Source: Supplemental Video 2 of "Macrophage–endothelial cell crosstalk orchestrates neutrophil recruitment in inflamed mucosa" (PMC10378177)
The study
The authors use intravital microscopy of the intestine in living, anaesthetised mice, with inflammation induced by LPS, to test whether macrophages, including those in contact with blood vessels, affect how neutrophils behave in the vessels.

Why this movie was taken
It is the macrophage-depletion condition, to be compared with a companion movie of LPS-treated mice without depletion. The mouse is a CX3CR1-EGFP reporter (green: CX3CR1-expressing cells, used to mark macrophages). It was given a CSF-1R antibody to deplete macrophages (400 µg every other day for 3 weeks) and LPS (100 µg, intraperitoneal, 24 h). Blue is PECAM-1 (CD31) staining, which outlines the blood vessels; red is a low dose of labelled anti-Ly6G antibody, which marks neutrophils. Single panel, spinning-disk microscope, small intestine viewed from its outer (serosal) side. The printed clock runs from 0 to 30 sec in 17 frames, about 1.9 s apart if evenly spaced. No scale bar is visible; the paper says the fields recorded contain venules 30–50 µm wide.

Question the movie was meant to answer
How do neutrophils move and interact with the vessel walls in inflamed intestine of a mouse given the macrophage-depleting antibody?

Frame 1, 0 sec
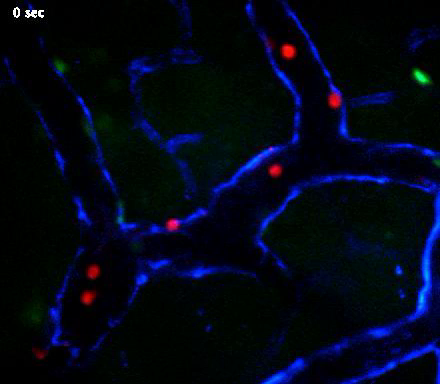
Post-capillary venules in the inflamed small intestine carry blood past an endothelium that can catch neutrophils. Elsewhere, selectins on activated endothelium let neutrophils tether and roll, then chemokines and integrins stop them, after which they flatten, crawl and may cross the wall. Macrophages on or near vessels could tune these steps through chemokines and cytokines, and this experiment asks how neutrophils behave once most macrophages should be gone, 24 h after LPS.

PECAM-1 outlines a branching network of wide vessels, probably venules, joined at several junctions, with thinner capillary-like branches nearby. CX3CR1-EGFP cells are sparse: one bright, compact cell lies in the tissue and a few dim ones touch or flank vessel walls. In the undepleted companion movie they cover about 4% of the field, against about 0.1% here. This fits substantial but incomplete depletion, although display gain may differ and monocytes can also express CX3CR1.

About half a dozen bright Ly6G-labelled neutrophils occupy the vessels, some against the endothelium and others apparently mid-lumen, though these could be touching the wall above or below the optical section. They are rounded and well separated, with no obvious spreading or clustering. Their compact outlines suggest slow movement or arrest, since free-flowing cells would probably smear, but one frame cannot separate rolling from firm adhesion.

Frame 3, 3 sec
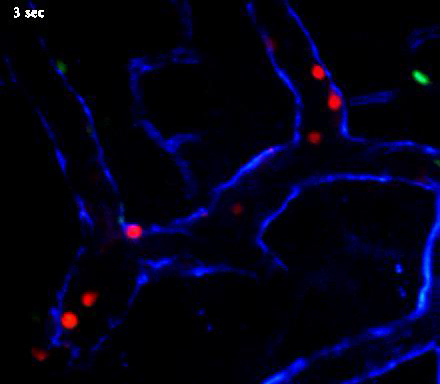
Most of the bright neutrophils are now travelling along the venules, while two hold their places, so rolling and firm adhesion coexist here. The neutrophil on the wall of the connecting venule moves along that wall to the next junction. In the wide segment beyond it, another passes a stationary cell and continues in the same direction, which gives the direction of flow. Each covers a few cell diameters in about 3 s, roughly 10 µm/s if the venules are 30–50 µm wide. That fits rolling on short-lived selectin bonds, since free-flowing cells would normally go far faster.

The overtaken neutrophil stays mid-lumen despite flow, so it is probably held by integrins to endothelium above or below the section. A second stays on the wall of the upstream venule, where a new neutrophil arrives. Another cell, dimmer as it travels, probably shifts in depth.

The rolling neutrophil now sits beside a dim CX3CR1-positive cell at the junction, but has not yet been seen to stop.

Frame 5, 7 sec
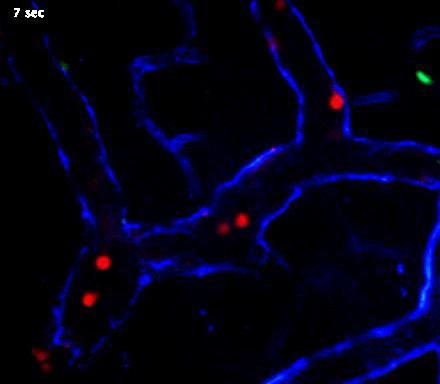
Neutrophils keep rolling while two stay firmly attached, and the rolling cells differ widely in speed. The neutrophil beside the dim CX3CR1-positive cell does not arrest there; it rounds the junction and continues downstream. In the connecting venule, one neutrophil moves at roughly 20 µm/s and nearly catches a dimmer one ahead that advances only about 5 µm/s. Because they share a vessel, the gap probably reflects differences in selectin bonding or in local shear at their depths, rather than in overall blood flow.

The two arrested neutrophils hold position. The one in the downstream segment has a small point facing upstream, perhaps a membrane tether or trailing uropod resisting flow. At the upstream wall, an arriving neutrophil overlaps the other arrested cell, but only one bright cell remains there by 7 s. The arrival therefore probably moved on, perhaps as the faint signal just downstream, without forming a lasting cluster. Another neutrophil enters from upstream.

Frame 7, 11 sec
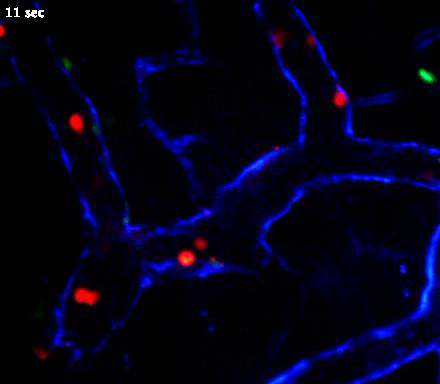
Neutrophils continue to roll at individual speeds, and rolling cells are now meeting the arrested ones. In the connecting venule, the brighter neutrophil slows as it draws level with its slower, dimmer neighbour, and by 11 s a bright cell leads a dim one. It has probably sped up and passed, although the two could have kept their order and traded brightness by changing depth. Either way, one cell's pace changed within seconds. This stop-and-go motion fits selectin bonds forming and breaking at random. The CX3CR1-channel signal on the leading cell, seen here in one frame, does not show macrophage contact.

The neutrophil that rounded the junction rolls downstream to the arrested cell, and the two now overlap. The arrested cell could be catching it by secondary tethering, or it may simply be passing at another depth; one frame cannot show arrest.

In the upstream venule, the attached neutrophil holds, while the newcomer rolls along the same wall toward it. A dim neutrophil on the opposite wall has barely moved since the start, so it is probably a third adherent cell. Another neutrophil appears in the side venule, and one sits at the field's edge there.

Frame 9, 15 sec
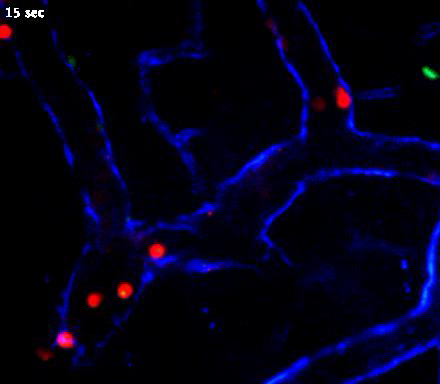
The meeting in the downstream segment does not end in capture: the rolling neutrophil separates from the arrested one and continues at about 10 µm/s to the far wall, while the arrested cell stays put. Touching an adherent neighbour was therefore not enough to stop it, or the two were at different depths.

In the connecting venule, the brighter neutrophil rounds the junction at roughly 15 µm/s, leaving behind its slower companion (about 10 µm/s). Both pass through without arresting, so selectin bonds are probably breaking before integrins can take hold. The CX3CR1-channel signal travels with the brighter neutrophil from 11 to 15 s, so it lies in or on that cell (bleed-through or true CX3CR1 label) and is not a macrophage it passed.

In the upstream venule, the newcomer rolls down the wall until it overlaps the attached neutrophil; capture or passage is still undecided. A dim neutrophil travels down the lumen from the opposite wall, but a faint signal remains where the third adherent cell was, so the traveller was probably a separate roller that passed it. In the side venule, the neutrophil seen mid-vessel at 11 s is gone within one frame, probably fast or out of focus, while the one at the field's edge has barely moved and is probably adherent.

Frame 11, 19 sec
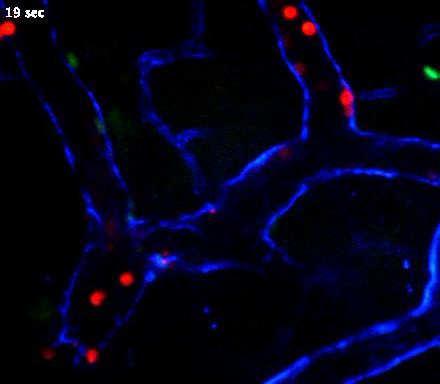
The endothelium keeps a few neutrophils firmly held while the rest roll past, and rolling cells change pace along their path. In the downstream segment, the brighter neutrophil goes by the arrested cell slowly (about 7 µm/s), then covers several cell diameters at about 20 µm/s. Its slower companion rounds the junction and drops to about 6 µm/s. Each probably slows where it gains selectin bonds and speeds up when they break. The neutrophil that had reached the far wall has left there, so that wall did not stop it, but a dim cell just beyond has kept its place since the start and is probably adherent.

In the upstream venule, the newcomer has not clearly left the attached neutrophil: a dimmer lobe now lies just downstream of it. This could be the newcomer slowed or captured there, or the attached cell's trailing end. Two more bright neutrophils enter behind them. The side-venule neutrophil still holds, supporting adhesion. CX3CR1-positive cells beside that vessel look brighter, but the vessel outlines and background brighten in the same channel, so this is not a cell response.

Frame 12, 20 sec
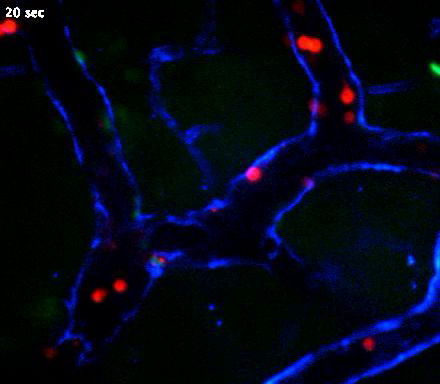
The endothelium slows one neutrophil without holding it beside the attached cell: the dim lobe in the upstream venule is now a separate, round neutrophil about two cell radii downstream. It was therefore probably the newcomer, creeping past at about 3–4 µm/s, and not the attached cell's trailing end. The attached neutrophil seems to leave the wall, but the other adherent cells are offset from the vessels in the same way, probably because the tissue moved between channel exposures, so I don't read this as detachment. It has an upstream point, like the arrested cell downstream, consistent with a tether under flow.

Rollers now occupy the connecting venule, which had held hardly any a few seconds before. A bright neutrophil has come about 15 µm/s along one wall, and a dimmer one appears at the opposite wall. Behind the attached cell, the rear of the two entering neutrophils catches the slower front one. In the downstream segment, the roller nears the arrested cell at only about 4–5 µm/s, close to stopping but still moving. A neutrophil has also appeared in the separate, previously empty venule.

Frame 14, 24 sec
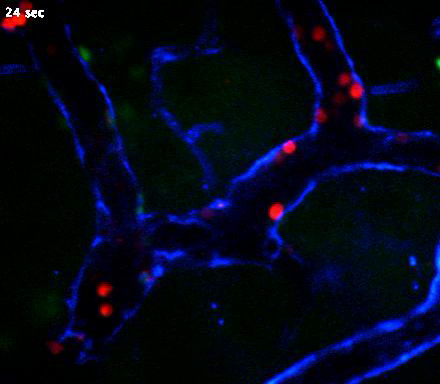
Rolling continues along both walls of the connecting venule, so selectin-mediated capture is probably not confined to one patch of endothelium. On one wall neutrophils cover about 10–14 µm/s toward the junction; on the other, a neutrophil advances steadily at about 10 µm/s once tissue motion is allowed for. The neutrophil in the separate venule crosses at about 18 µm/s and is gone.

In the downstream segment the slow roller passes the arrested cell, which again fails to capture it. The newcomer in the upstream venule creeps even more slowly, about 1–2 µm/s, to the junction corner, perhaps nearing integrin-mediated arrest. Behind it, the entering pair reaches the still-attached neutrophil; one now lies beside it, while the other's fate is unclear.

Several neutrophils now crowd the side venule's edge, a possible local cluster, although tissue drift may have brought some into view. Below the downstream junction, a faint CX3CR1 signal with a Ly6G speck has been shifting along the wall at several µm/s. Patrolling monocytes crawl at only about 12 µm/min in small vessels [PMC5742122], so this is too fast for crawling by a macrophage or monocyte; it may be a rolling monocyte.

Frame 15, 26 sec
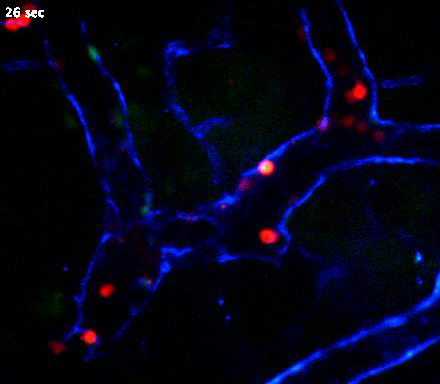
The endothelium still holds the same few neutrophils while their neighbours roll on, so stable adhesion remains the exception. In the downstream segment, the roller that crept toward and past the arrested cell has sped up from about 5 to 11 µm/s, as expected if its selectin bonds released before integrins took hold. The arrested cell and the dim one beyond it hold, strengthening the case that both adhere; the crowd at the side venule's edge also persists.

In the upstream venule, the attached neutrophil looks farther from its wall, but its position matches other adherent cells while the vessel outlines shift, so this is tissue motion. Its neighbour probably rolled around it and is now the dim lobe downstream. The newcomer is still at the junction corner, moving at about 2 µm/s, so it is barely rolling but not proven arrested. Two other dim neutrophils lie near it at the mouth of the venule, one probably from the adjoining branch.

In the connecting venule, rollers continue along both walls at about 10–11 µm/s. One shows bright CX3CR1-channel signal filling its body, which other equally bright rollers lack. A macrophage lying behind it would look the same in a single frame, so this does not establish contact.

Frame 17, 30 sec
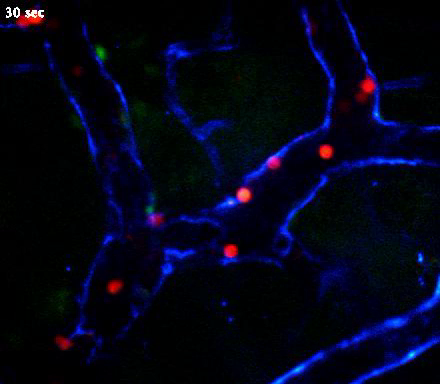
The venule endothelium slows neutrophils but rarely holds them. The newcomer, still dimly visible at the junction corner at 28 s, has faded to a trace by 30 s, so it lingered about 8 s and then left or dropped out of focus. A different neutrophil, probably one of the dim cells that were beside it, moves off along the connecting venule at about 10 µm/s. The opposite-wall roller continues at about 10 µm/s, and another reaches the junction beside the dim CX3CR1-positive cell; its fate is not shown.

The CX3CR1-channel signal on the bright roller travels with it as it goes from about 6 to 10 µm/s, so it is probably in the cell itself (bleed-through, or a monocyte binding some antibody), not an overlapping macrophage.

The upstream attached neutrophil lies against its wall again, confirming tissue motion. A dimmer companion has stayed beside it for about 4 s, possibly captured. The downstream arrested cell has held for the full 30 s, probably through integrins. Rolling thus predominates, with few arrests and no visible transmigration; one field cannot attribute this to macrophage loss.

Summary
Inflamed venules use brief endothelial bonds, elsewhere mainly selectins, to slow neutrophils, and integrins to hold them. Here neutrophils travel through converging venules, round the junctions and leave downstream, at roughly 2–20 µm/s (scaled from the stated venule width). From 0 to 15 s they roll at individual speeds, one probably overtaking another in the same vessel. From 15 to 24 s several creep past attached cells, and rollers in the downstream segment then speed up again. From 20 s Ly6G-labelled cells are more numerous in the upstream and connecting venules, rolling along both walls. One creeping cell lingers at a junction corner from about 20 to 28 s and is almost gone by 30 s.

Two bright neutrophils, one on the upstream wall and one in the downstream segment, hold position relative to the vessels throughout, moving only with the drifting tissue. A dim cell just beyond the downstream segment and another on the upstream venule's opposite wall also hold, as does a bright side-venule cell from at least 9 s. A companion stays beside the upstream cell from about 26 s. CX3CR1-positive cells remain sparse. No neutrophil is seen crossing the endothelium.

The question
In this antibody-treated, LPS-inflamed field, most visible neutrophils roll and few adhere firmly. Rollers pass adherent cells, the junction and vessel walls without lasting arrest (7, 13–15, 19 and 24 s), while about five cells, two of them dim, hold still. Adhesion is therefore reduced to a minority of cells, not abolished.

In the undepleted companion movie, CX3CR1-positive cells cover about 4% of the field (about 0.1% here). Five or six intravascular neutrophils hold still there, many beside CX3CR1-positive cells, and few roll. The visible contrast is thus more in the share that rolls than in the number held.

The answer remains partial: one field of 30 s per condition, sampled every 1.9 s, makes identities uncertain, and fast free-flowing cells could be missed. It cannot show that macrophage loss causes the pattern. CSF-1R-blocking antibodies also reduce Ly6C-low blood monocytes [PMC13470356], and replicate mice, confirmed depletion and flow rates are needed.

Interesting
1. Rollers repeatedly pass attached neutrophils without lasting capture (11–26 s), though one companion lingers from 26 to 30 s. In the undepleted movie, a roller stops beside an attached neutrophil at about 9 s and stays at least until 26 s. Adherent cells may recruit others poorly after depletion. Low to moderate confidence, since these are few events and cells may pass at different depths. Fast volumetric imaging in both conditions, with P-selectin or PSGL-1 blockade, would test it.

2. The long-held bright neutrophils have no visible CX3CR1-positive cell beside them, while cells pass the dim one at the junction without being seen to stop. Some adhesion sites may depend on local endothelium instead. Low confidence: few cells, one plane, and CX3CR1-negative macrophages would be missed. Mapping ICAM-1, E-selectin and macrophages around arrest sites over many fields would test it.

3. Two bright rollers carry CX3CR1-channel signal with them (11–15 s and 26–30 s), and a faint CX3CR1-positive patch moves along the lower wall near the downstream junction at several µm/s (15–24 s), much faster than patrolling monocytes crawl [PMC5742122]. Bleed-through, monocytes binding antibody, or cell fragments could explain them. The co-movement is fairly certain, the identity is not. Single-colour controls and CCR2 or Ly6C labelling would separate these.

